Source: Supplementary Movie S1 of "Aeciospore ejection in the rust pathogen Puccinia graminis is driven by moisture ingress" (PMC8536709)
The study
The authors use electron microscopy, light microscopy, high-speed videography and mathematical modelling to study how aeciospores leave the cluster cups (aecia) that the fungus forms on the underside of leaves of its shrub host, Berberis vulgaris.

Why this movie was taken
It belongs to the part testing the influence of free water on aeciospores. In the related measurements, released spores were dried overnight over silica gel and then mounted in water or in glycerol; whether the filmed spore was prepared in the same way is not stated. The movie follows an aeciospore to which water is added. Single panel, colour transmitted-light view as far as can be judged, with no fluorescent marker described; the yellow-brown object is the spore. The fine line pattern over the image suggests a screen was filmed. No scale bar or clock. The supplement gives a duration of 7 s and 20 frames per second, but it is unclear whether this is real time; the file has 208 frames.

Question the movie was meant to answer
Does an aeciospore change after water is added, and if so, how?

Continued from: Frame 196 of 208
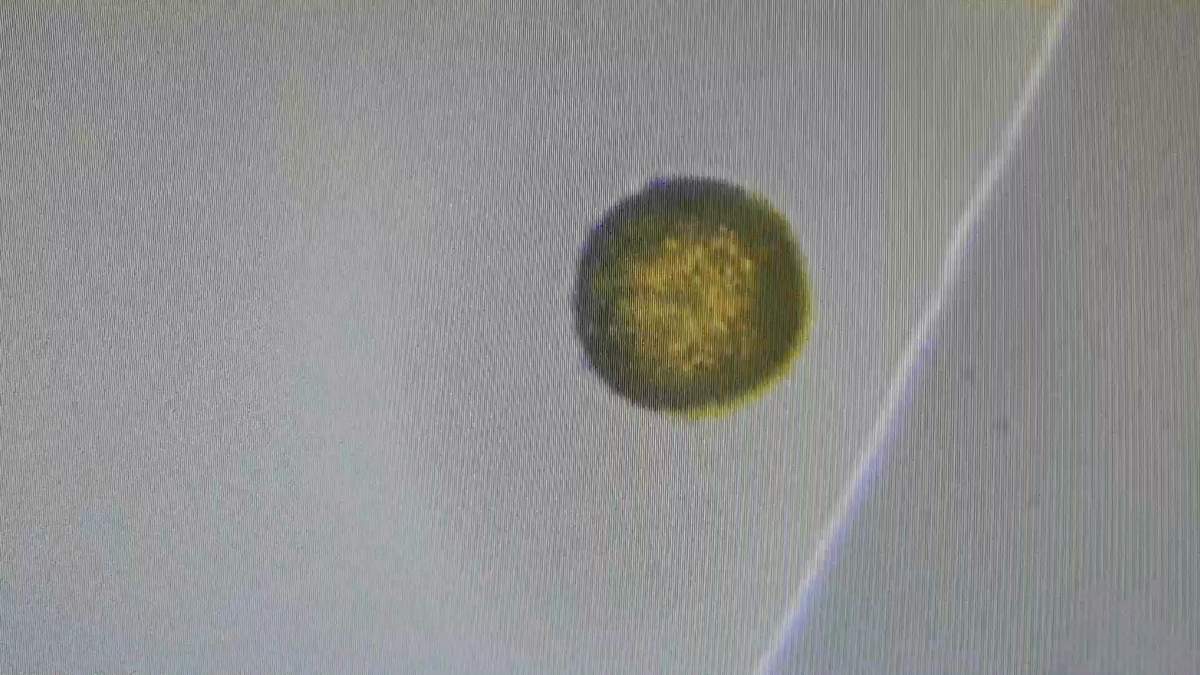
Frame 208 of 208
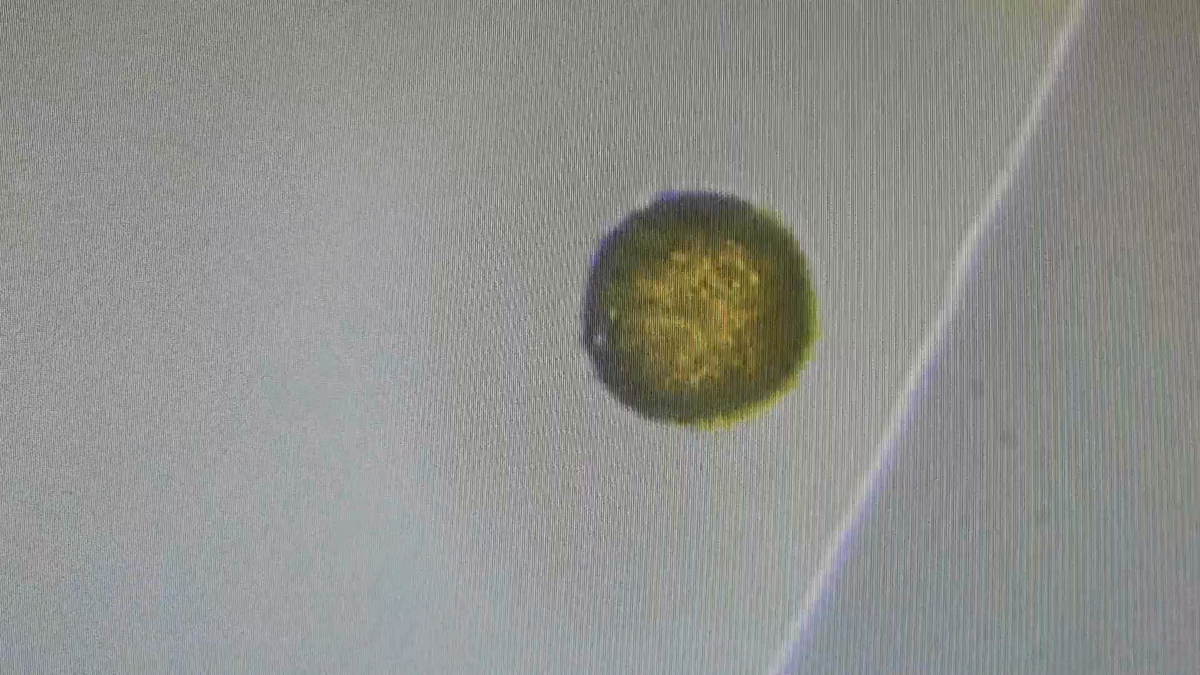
The spore ends the movie swollen, nearly spherical and intact. From frame 196 to 208 (about 0.4 to 0.6 s if real time), it does not grow; if anything it becomes about 1% narrower, close to the uncertainty of its margin. This supports a plateau where wall resistance balances water entry, though slight tilt, focus change or a small real contraction could explain the narrowing. Its small displacement is shared by the boundary, so the view moved rather than the cell.

The bright spot at the margin farthest from the boundary reappears by about frame 202 in much the same place and persists, so my frame 196 suggestion of a shed plug or vanished air bubble is unlikely. A fixed pore, wall gap or droplet dimmed by focus or screen pattern fits better. Nothing emerges there, and the droplet-like grains keep their arrangement.

The diameter is now about one-sixth larger than at frame 55 and a little over one-fifth larger than before the boundary appeared, with flattened faces rounded out. Similar rounding among packed spores could help push neighbours apart, but ejection itself is not shown here.

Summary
The aeciospore is a thick-walled, warty cell that swells and rounds up, most likely because water enters by osmosis and turgor pushes out its flattened wall; soaking of the wall could contribute. Times span 30 to 20 frames per second and assume real-time playback. Until frame 22 (0.7–1.1 s) it keeps its blunt-cornered form and constant size. A boundary, probably the edge of the added water, appears in a single frame at frame 23, and the spore is still five-sided and unswollen at frame 24. Between frames 24 and 46 (0.8–2.3 s) its diameter rises by roughly 9%, mostly before frame 33, while margin and boundary keep about the same sharpness. A focus change at frames 46–51 then makes the outline smoother and about 4% smaller. Between frames 55 and 81 (1.8–4.1 s) its corners blunt, faces bow outward and diameter gains about 4%. It grows faster to frame 107 (3.6–5.4 s), by a further 7–8%, and then slows: about 2% from frame 111 to 127 and 2% from frame 128 to 154. From about frame 160 (5.3–8 s) it is on a plateau, with a final narrowing of 1–2% that could be tilt, focus or slight contraction. The spore ends intact, without a visible germ tube.

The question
Yes, the aeciospore changes: it loses its corners, becomes nearly spherical and enlarges. Frames 1 and 24 show the angular form at similar width; frames 107, 154 and 208 show the swollen form. Its diameter ends roughly 22–25% larger than before the boundary appeared, implying about 1.8 to 2 times the volume if the starting cell was about equally deep; its depth is not visible. The change of focus makes this total approximate, but the gain of about 16–19% after frame 55 was made at steady focus and magnification. The movie answers clearly that shape and size change, but only partly that water causes this. Growth starts within a few frames of the boundary's arrival, which fits, but wetting is inferred from the boundary, and there is no scale bar or dry control. One spore cannot show ejection.

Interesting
1. Growth is not a simple slowing curve: a quick early gain, a slow phase while the corners blunt, a faster expansion in all directions up to about frame 107, then slowing. The wall may unfold before it stretches, or early water may fill depth that the view cannot show. Confidence is moderate for the later phases and lower across the focus change. Timed three-dimensional imaging of wall-stained spores could separate these; graded osmotic solutions and killed spores would distinguish turgor from wall soaking.

2. Measurable enlargement follows the boundary within about five frames (under 0.3 s if playback is real time), so the wall probably does not hold water back for long, but most swelling takes seconds. If packed spores swell this slowly, a sudden launch would need stored pressure and a quick release rather than fast swelling itself. Confidence is low, since the moment of wetting and the playback rate are uncertain. Dye-marked water and timed high-speed imaging of single and packed spores could test this.

3. A bright spot near the margin farthest from the boundary becomes distinct by about frame 164, almost vanishes at frame 182 and returns by about frame 202, remaining at frame 208. It may be a germ pore or its plug, a wall gap or a droplet, with visibility changed by focus or screen pattern. Confidence is low. Wall and lipid stains, focus series and later germination on a wheat leaf could identify it.

